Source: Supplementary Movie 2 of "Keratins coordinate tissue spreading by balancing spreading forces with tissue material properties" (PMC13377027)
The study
The authors film living zebrafish embryos during epiboly, when the enveloping cell layer (EVL), a thin surface epithelium, spreads over the large yolk cell. An actomyosin band in the yolk syndrome-free surface layer of the yolk cell, the yolk syncytial layer (YSL), is thought to pull on the EVL margin. They study keratin filaments and tissue mechanics.

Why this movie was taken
It compares two Tg(krt18:Krt18-GFP) embryos, in which green reports GFP-tagged keratin 18. Left, labelled Control: injected with 0.2% phenol red. Right, labelled CAMypt: 100 pg mRNA for constitutively active myosin phosphatase injected into the YSL, meant to lower actomyosin contractility and pulling there. Lateral views, 10 min per frame, 40 frames; the printed clock (h:min:s, hours post fertilisation) runs from 04:30:00 to 11:00:07. Scale bar 100 µm. Yellow and white appear to be the brighter end of the display scale, though the paper does not state this.

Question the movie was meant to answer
Does changing the pulling force from the YSL affect keratin in the EVL over time, and if so how?

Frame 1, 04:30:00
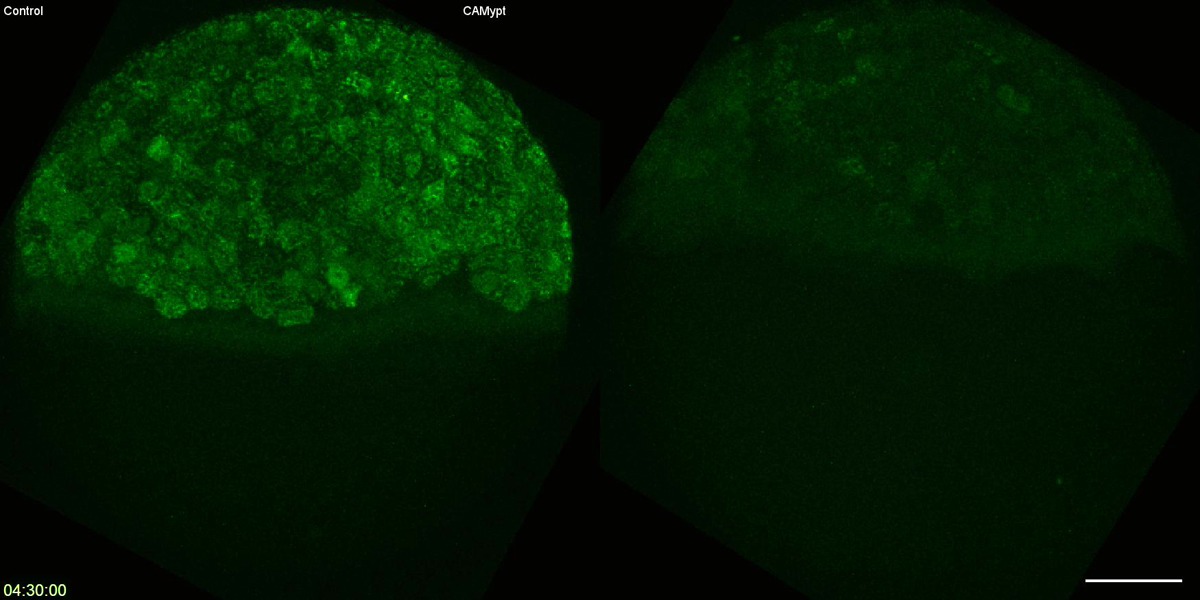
The enveloping layer (EVL), a one-cell-thick epithelium, caps the blastoderm and has begun to spread over the yolk cell. Its marginal cells are attached to the yolk syncytial layer (YSL), whose actomyosin band is thought to pull the sheet vegetally as epiboly proceeds. Keratins such as Krt18 pair with type II partners into filaments that, in other epithelia, anchor at desmosomes, spread load and resist overstretching. Constitutively active myosin phosphatase keeps myosin regulatory light chain dephosphorylated, so putting it in the YSL should weaken the pull without directly altering the EVL, and ask whether EVL keratin responds to that force.

The control EVL margin already lies near the equator of the egg, whereas the CAMypt margin is roughly 80 µm nearer the animal pole, so the two embryos do not start level. Control EVL cells already contain Krt18-GFP, grainy and uneven from cell to cell, with rounded marginal cells giving a scalloped edge; a faint band just vegetal to them is probably the YSL. No long filament bundles are resolved yet. In the CAMypt embryo only scattered cells rise above a dim background. This gap exists before much spreading, so it may reflect early loss of tension, but equally the lag in spreading, transgene dosage or onset of expression. Each embryo's change over time will therefore be more informative than this starting contrast.

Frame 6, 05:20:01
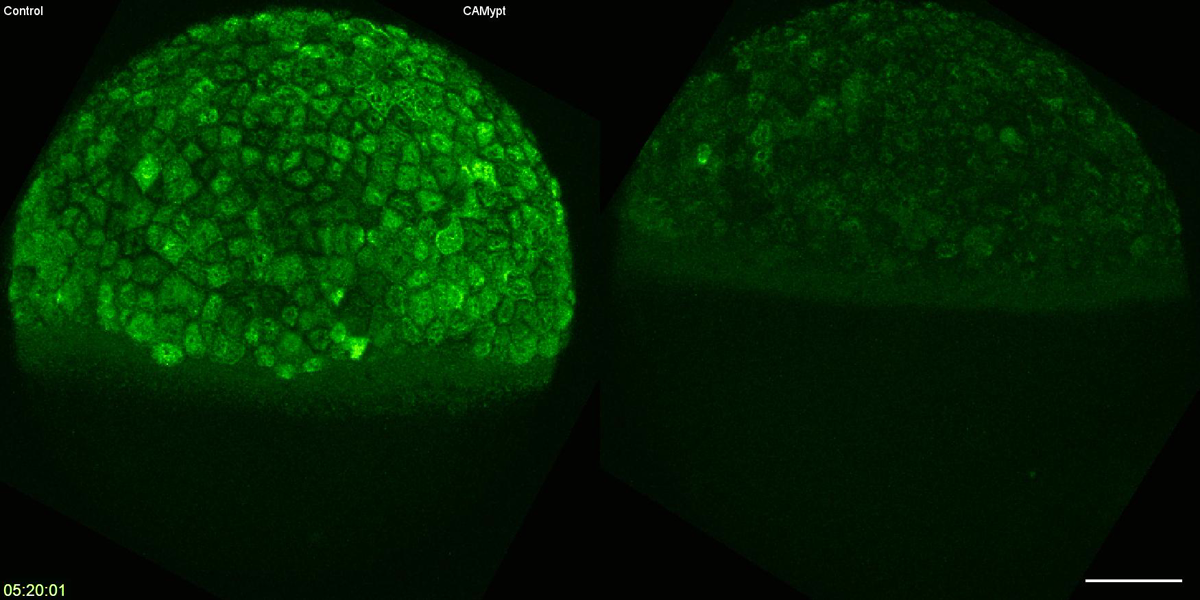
The control EVL is spreading and building up Krt18 at the same time. Its margin has moved roughly 50 µm vegetally in 50 min, and the notch in its edge has largely filled in. The faint band ahead of the margin has widened a little and moved with it, which supports reading it as the YSL. Cells across the cap are brighter and now appear as polygons with dark borders. Krt18-GFP is therefore mostly inside the cells, with fine meshwork in a few, and little is concentrated at junctions. Several large marginal cells have given way to clusters of smaller ones, probably through EVL divisions.

The CAMypt embryo also brightens, patchily, with short strands or grains in scattered cells. Its rise is small in absolute terms, but measured above the yolk background it is about 1.5-fold, at least matching the control's 1.4-fold. Its YSL front advances about 45 µm against about 60 µm in the control, so epiboly is slower but not blocked. A lower level rising in parallel fits transgene dosage or later onset of expression at least as well as reduced pulling at this stage.

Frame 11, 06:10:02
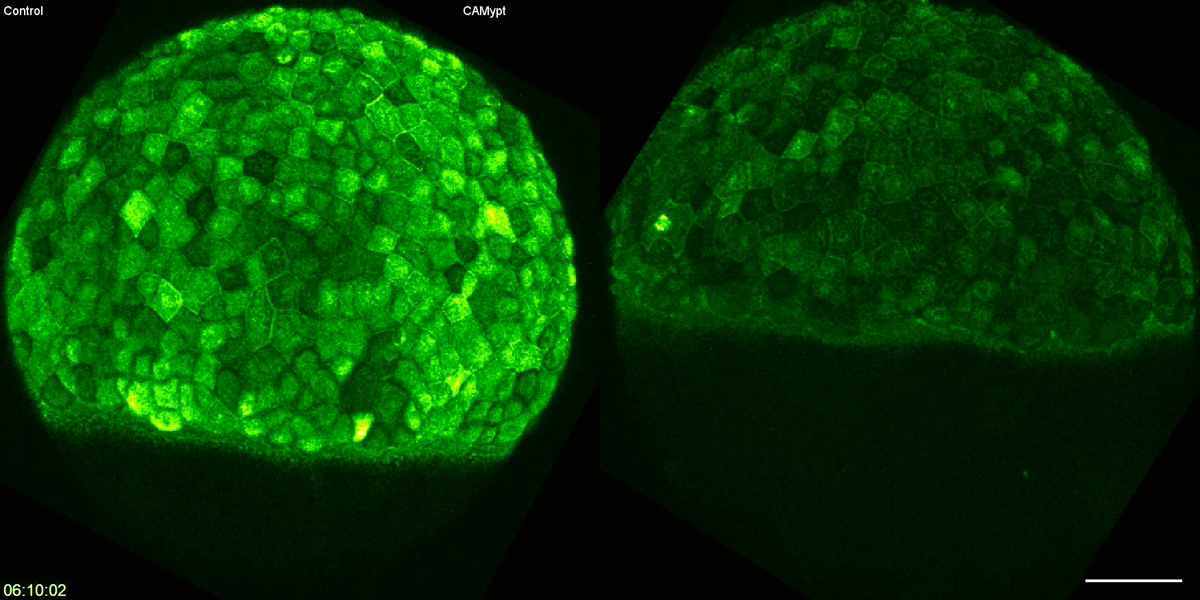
The control EVL is now catching up with the YSL front. Its margin advances about 80 µm while the front moves nearer 50 µm, so the YSL band ahead shrinks to a thin rim. In other zebrafish work the external YSL contracts at this stage and draws the EVL margin along, which this fits, although the movie shows no myosin or tension.

Krt18 rises across the sheet and also begins to change arrangement. From about 05:40, thin Krt18-GFP lines appear along some cell borders that were dark before, first near the animal side and then mid-cap. Probably filaments are gathering at the cortex, perhaps at desmosomes. Neighbours still differ sharply, and a large, Krt18-poor cell lies close to the margin.

CAMypt cells remain much dimmer but outline their borders too, clearly by 06:00, so cortical Krt18 does not require control expression levels. In proportion their Krt18 rises as much as the control's, about 1.6-fold above background. Their YSL band also narrows to a thin, brighter rim, its front advancing about 40 µm with a wavier edge. Pulling may therefore be reduced rather than abolished; dosage and timing remain alternatives for the dimness.

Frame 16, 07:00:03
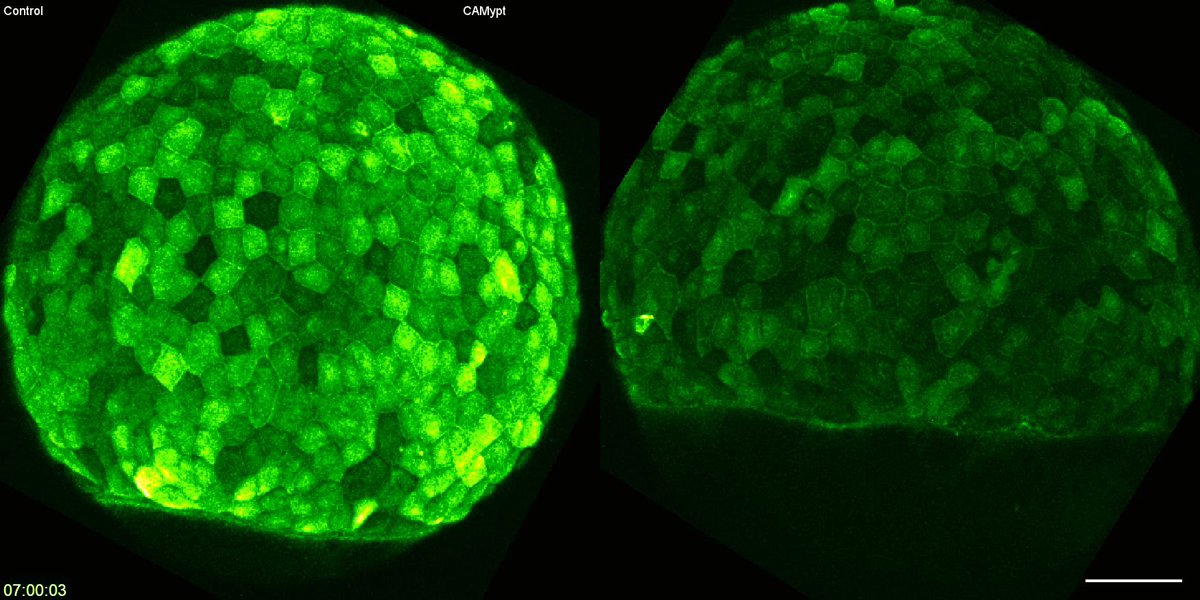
The control EVL, already well past the equator, is closing over the vegetal pole and now covers about 90% of the egg's height in this view. Its margin advances about 85 µm, while cells higher in the cap move less, so the sheet stretches along the animal-vegetal axis. Krt18 keeps rising, though more slowly, and the dark gaps between neighbours soften as cells fit into a tighter mosaic, with fine cortical lines persisting. A few Krt18-poor cells keep their identity and now stand out beside bright neighbours. Such contrast probably reflects mosaic expression, because neighbours should share similar loads.

The CAMypt EVL margin moves just as far, about 85 to 90 µm, unless some embryo rotation contributes, and is itself now beyond the equator. Its YSL band has condensed into a thin Krt18-bright rim; the control margin carries a similar rim. Any loss of pulling has therefore not slowed epiboly in this interval. Krt18 rises by about 15% above background in each embryo. At 07:00 the CAMypt margin roughly matches the control's at 06:00, yet its sheet is about half as bright. Delayed staging alone therefore explains the gap less well; transgene dosage and reduced tension both remain possible.

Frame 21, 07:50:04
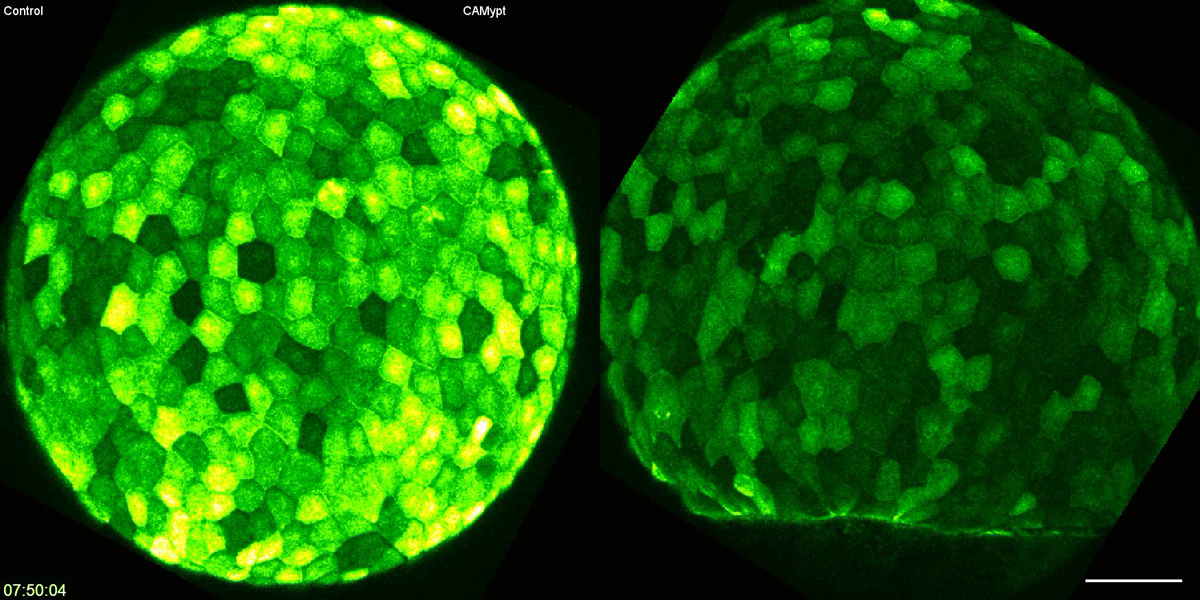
The CAMypt EVL is now deep in the vegetal half, and its marginal cells must fit around a shrinking circumference. From about 07:30, Krt18-bright cells there lengthen along the animal-vegetal axis and taper toward the margin. The thin Krt18-bright rim ahead of them persists and becomes discontinuous; because it formed as the YSL band narrowed, much of it is probably keratin in the YSL, packed against the EVL attachment. The margin and the cells just behind it advance about 100 µm, against roughly 80 to 90 µm mid-cap and 45 µm nearer the animal side, a gradient that remains after allowing for the egg's curvature. The sheet therefore still stretches, so contractility elsewhere or residual YSL pulling must suffice.

The control margin passes out of view on the vegetal side, so its speed can no longer be compared. Krt18 rises there by about 30% above background against about 20% in CAMypt, the first interval in which the two clearly diverge in proportion. Many control cells brighten most at their centres, perhaps from perinuclear filaments or greater thickness there, while cortical lines persist. The same Krt18-poor cells stay poor, supporting mosaic expression. CAMypt has roughly reached the control's 07:00 position, yet remains much dimmer, which again argues against delay alone.

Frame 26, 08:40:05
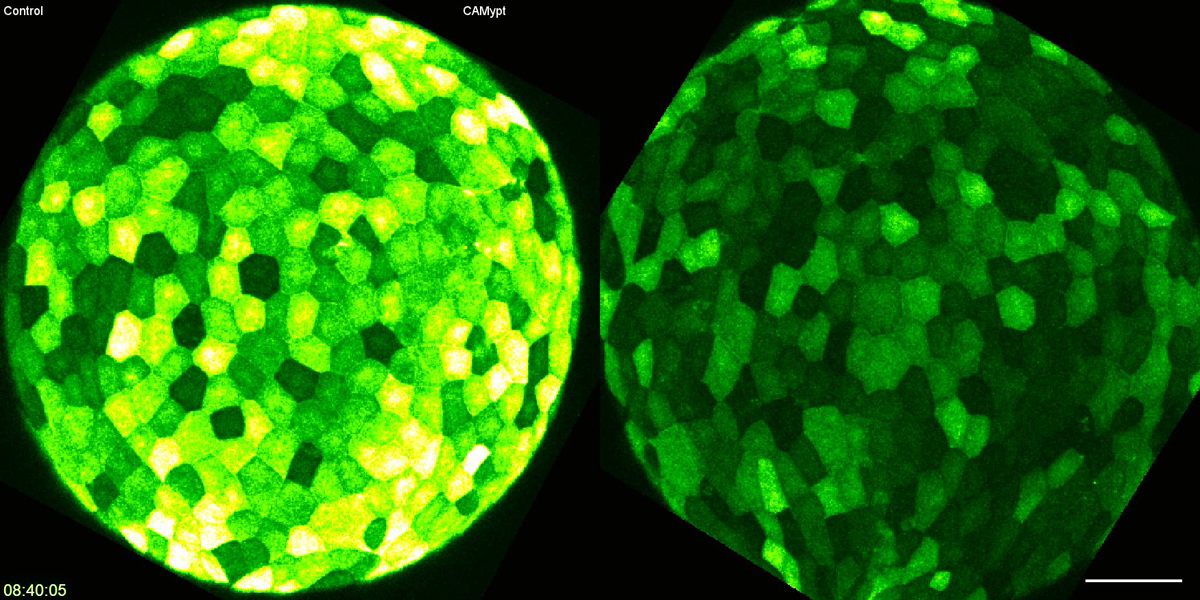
The CAMypt EVL keeps closing over the vegetal half at an undiminished pace, about 20 µm every 10 min, until its margin leaves view around 08:30. Tracked cells move about 75 µm near the margin, 50 µm mid-cap and 30 µm nearer the animal side, so the sheet is still being stretched. Cells behind the margin lengthen and narrow toward it, both Krt18-bright and Krt18-poor ones. Stretch alone therefore does not set a cell's Krt18 level; mosaic expression probably explains much of the difference.

Control cells in view now shift only about 15 to 30 µm, yet Krt18 keeps climbing, with only the brightest few cells near the display maximum. Their interiors fill more evenly and largely drown out the cortical lines. A few irregular Krt18-bright fragments drift across control cell borders for 30 min or more without leaving two daughters, probably remains of dying or extruded cells. A different event appears at 08:40, when a Krt18-poor cell pinches in two with a bright star at its waist: EVL division is under way. CAMypt brightens only slightly. The control-to-CAMypt ratio above background, about 2.6 at 07:00, is now about 3.2. That fits force-dependent keratin accumulation; a fixed lower transgene dose would widen the absolute gap but not, by itself, the ratio.

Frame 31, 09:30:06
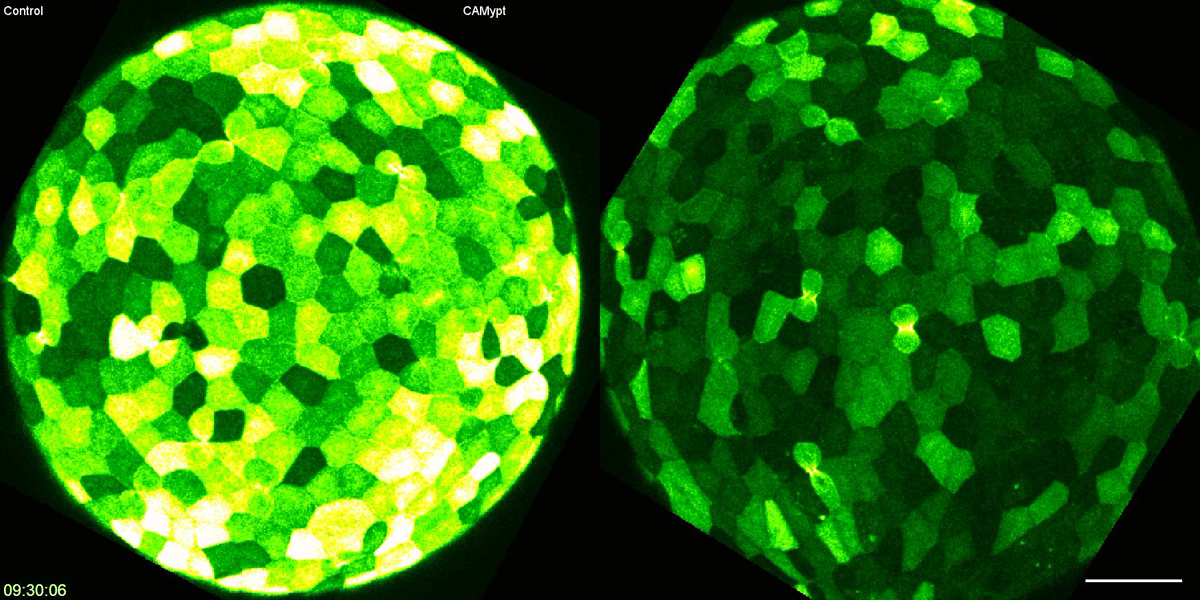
EVL cells in both embryos are dividing. In other work EVL division slows by 50% epiboly and is negligible after about 60% (PMC8034978, PMC13139408), so this is a late round, beginning as the sheets close over the yolk. In the CAMypt embryo, a Krt18-bright cell near mid-sheet is still polygonal at 09:20 and a dumbbell by 09:30, with Krt18-GFP concentrated at its waist; at least two others pinch similarly. The cleavage furrow is probably gathering existing filaments and cytoplasm into a thick, narrow bridge, because 10 min is short for local synthesis. A long cell divides across its length, leaving a fading focus between its daughters. Several divisions run roughly animal-vegetal; in other work, EVL divisions earlier in epiboly favour that axis and relieve tension (PMC8034978).

The control also shows star-shaped foci that deform neighbours, where cells are pinching in two. A Krt18-poor cell there divides into two poor daughters, supporting inherited mosaic expression.

CAMypt cells still move vegetally about 15 to 40 µm, control cells mostly about 10 µm or less. Control Krt18 rises by about 13%, while CAMypt shows no clear sheet-wide rise; a fixed lower dosage does not by itself predict this plateau.

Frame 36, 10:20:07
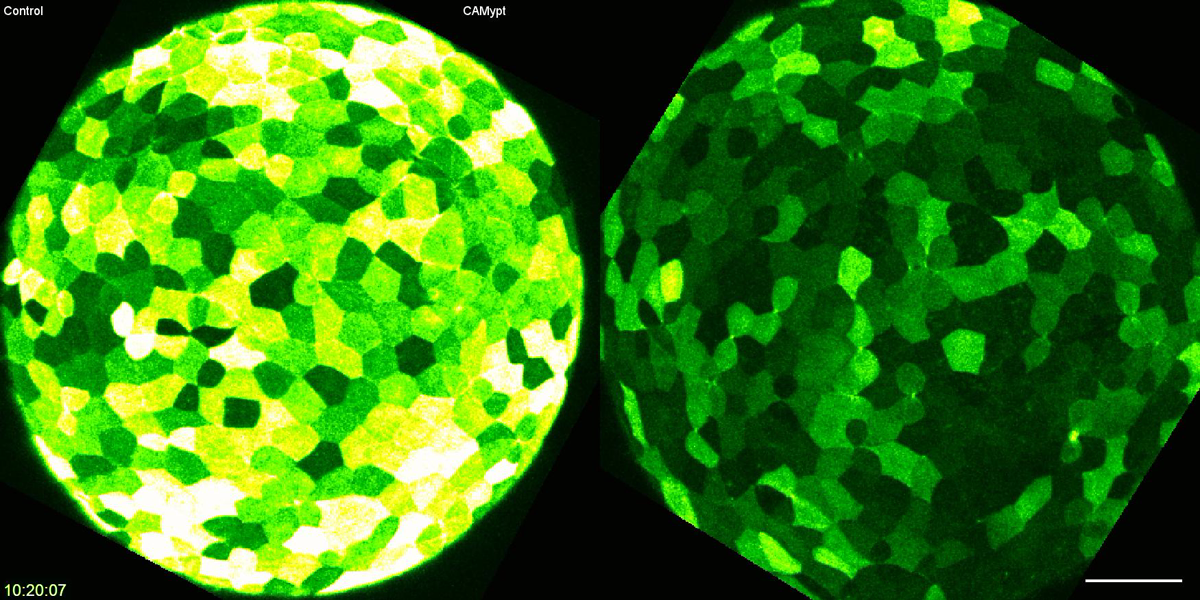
EVL divisions continue in both embryos, and the CAMypt dumbbell cell shows their course. Its waist closes quickly: Krt18-GFP is a broad band at 09:30, narrower by 09:40, and mostly dispersed by 10:00. This fits the furrow gathering existing filaments, then releasing them to the daughters. Reintegration is slower: at 10:20 both daughters remain in the sheet, tapered toward a thin contact, and the neighbour in line with them is drawn to a point. New furrows appear meanwhile, one concentrating Krt18 between 10:10 and 10:20. Such foci therefore mark cytokinesis, not sheet-wide reinforcement.

In the control, a very bright cell yields two bright daughters while the poor pair stays poor, strengthening inherited mosaicism. The control sheet no longer advances: animal-side cells drift slightly vegetally and vegetal cells slightly back. Yet Krt18 rises by almost 20%, with more cells clipping, so accumulation continues without visible spreading. CAMypt gains little beyond scattered cells. The widening ratio fits lower tension better than a fixed lower dosage, but the movie does not measure tension and the control's late rise is not tied to movement.

Mid-sheet CAMypt cells shift roughly 40 to 50 µm, largely sideways, so embryo rotation probably contributes and this is poor evidence for continued vegetal pulling.

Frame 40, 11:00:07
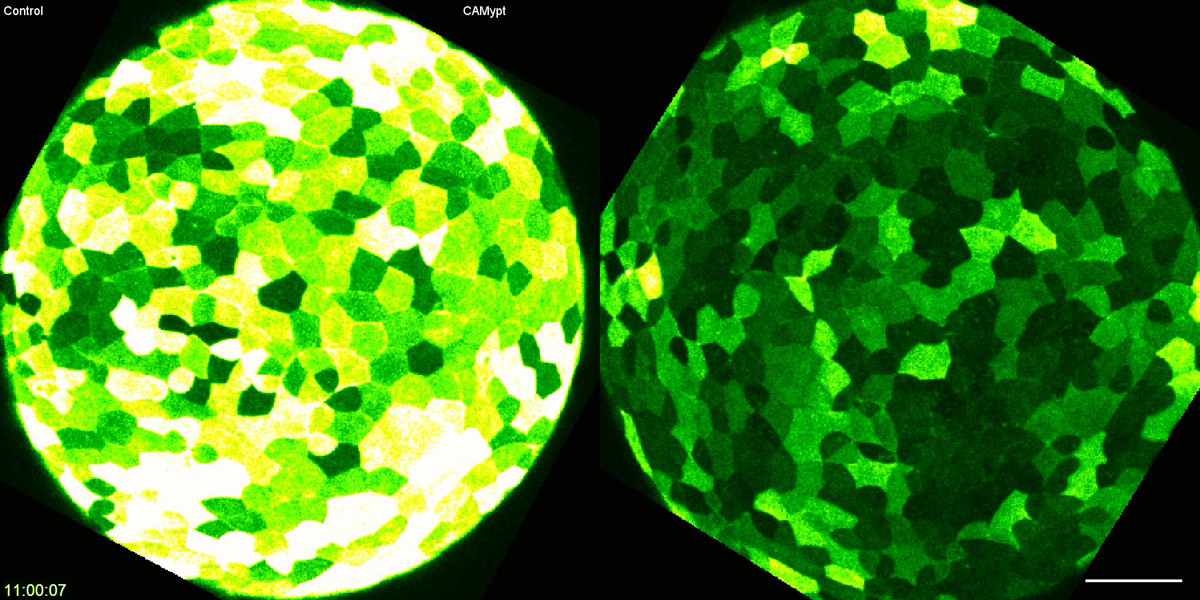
Divisions are still subdividing the EVL. In the CAMypt embryo, the tapered neighbour in line with the earlier daughters now divides itself: Krt18-GFP fills its waist at 10:30, then mostly disperses by 10:40, and its two daughters join the earlier pair in a line of tapered cells. A Krt18-poor cell nearby also splits into two poor daughters, yet a bright star marks its waist at 10:30. That keratin probably belongs largely to the neighbours pulled in by the furrow, so foci at furrows can combine keratin from the dividing cell and from those around it.

By 11:00 many more control cells clip, about a sixth of the sheet, so the measured rise of about 25% above background is an underestimate. CAMypt brightening also resumes, by about 15%, with cells shifting sideways about 40 µm, probably mostly rotation. Over the movie, control EVL accumulates far more Krt18, as expected if YSL pulling promotes it. However, the two rose in parallel until about 07:00 and diverged only later, much of the divergence coming when control cells barely moved. CAMypt spreading lagged early but then kept pace, tension was not measured, closure is out of view, and one embryo per condition cannot settle the cause.

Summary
The EVL spreads as a continuous epithelium over the yolk cell while building a keratin network. Its margin is coupled to the YSL, whose actomyosin is thought to pull it vegetally. At 04:30 the control margin is already near the equator and the CAMypt margin roughly 80 µm behind; control cells contain grainy Krt18-GFP, CAMypt cells very little. Over the first 50 min the CAMypt YSL front advances about a quarter more slowly. By 06:10 Krt18 outlines some cell borders in both embryos, and both EVL margins have nearly caught up with their YSL fronts, whose bands shrink to Krt18-bright rims. The control margin passes out of view by 07:50, when CAMypt marginal cells taper toward their rim; the CAMypt margin leaves view around 08:30. Cells nearer the margin move farther than animal cells, so the sheet stretches as it spreads. From about 08:40 to 09:00, a late round of divisions subdivides both sheets, with Krt18 concentrated briefly at furrows. Control Krt18 climbs until about a sixth of the sheet clips at 11:00; CAMypt cells gain far less and remain patchy.

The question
The movie answers this partly. It supports the idea that YSL pulling promotes Krt18 accumulation in the EVL: the control ends about 4.5 times brighter than CAMypt above background. The timing is informative. Until 07:00 the ratio does not widen, staying near 2.5, so the early gap could be dosage, expression onset or the spreading lag. After both margins have passed the equator, when in other work the actomyosin band contracts circumferentially (PMC12912265), the ratio widens to about 3.2 at 08:40 and 4.5 at 11:00. Delay alone is a poor explanation: aligned by margin position, the control rises about 2.5-fold over the next four hours and CAMypt about 1.6-fold. A fixed lower dose would keep the ratio constant, so it does not explain this divergence by itself. CAMypt reduces accumulation rather than abolishing it, and cortical Krt18 still forms.

Limits remain. Tension was not measured. CAMypt spreading was slow early but later kept pace, so loss of pulling is not evident in its movement. More than half of the control's rise comes after 07:50, with its margin out of view and its cells moving little. Another control of the same study (Movie 4) spreads more slowly than this CAMypt embryo between 06:10 and 07:50, and its cap signal levels off after 07:50, so embryos vary and one per condition is not enough. The ratios also assume that display brightness is proportional to signal.

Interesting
First, Krt18 concentrates at cleavage furrows (09:30), then disperses within roughly 20 to 30 min. Furrows may gather existing filaments, and neighbours' keratin may contribute. I am confident of the accumulation, less so of its source. Photoconverting Krt18 in single cells, with a membrane marker, would test this.

Second, neighbouring cells differ greatly in Krt18, and both bright and poor cells pass their level to their daughters. Mosaic transgene expression is likely; real differences in keratin content are possible. Staining endogenous Krt18 would distinguish these, and laser cuts or strain measurements would show whether poor cells deform more.

Third, a Krt18-rich rim forms at the EVL margin as the YSL band narrows, in CAMypt from about 06:10 and in controls too. In the Movie 4 control it arises from a speckled band ahead of the EVL, so much of it is probably keratin inside the YSL, condensed against the attachment. The rim is clear; which side of the junction carries it, and whether tension builds it, is a guess. Vegetal imaging with YSL, myosin and junction markers, plus laser ablation at the margin, would test it.

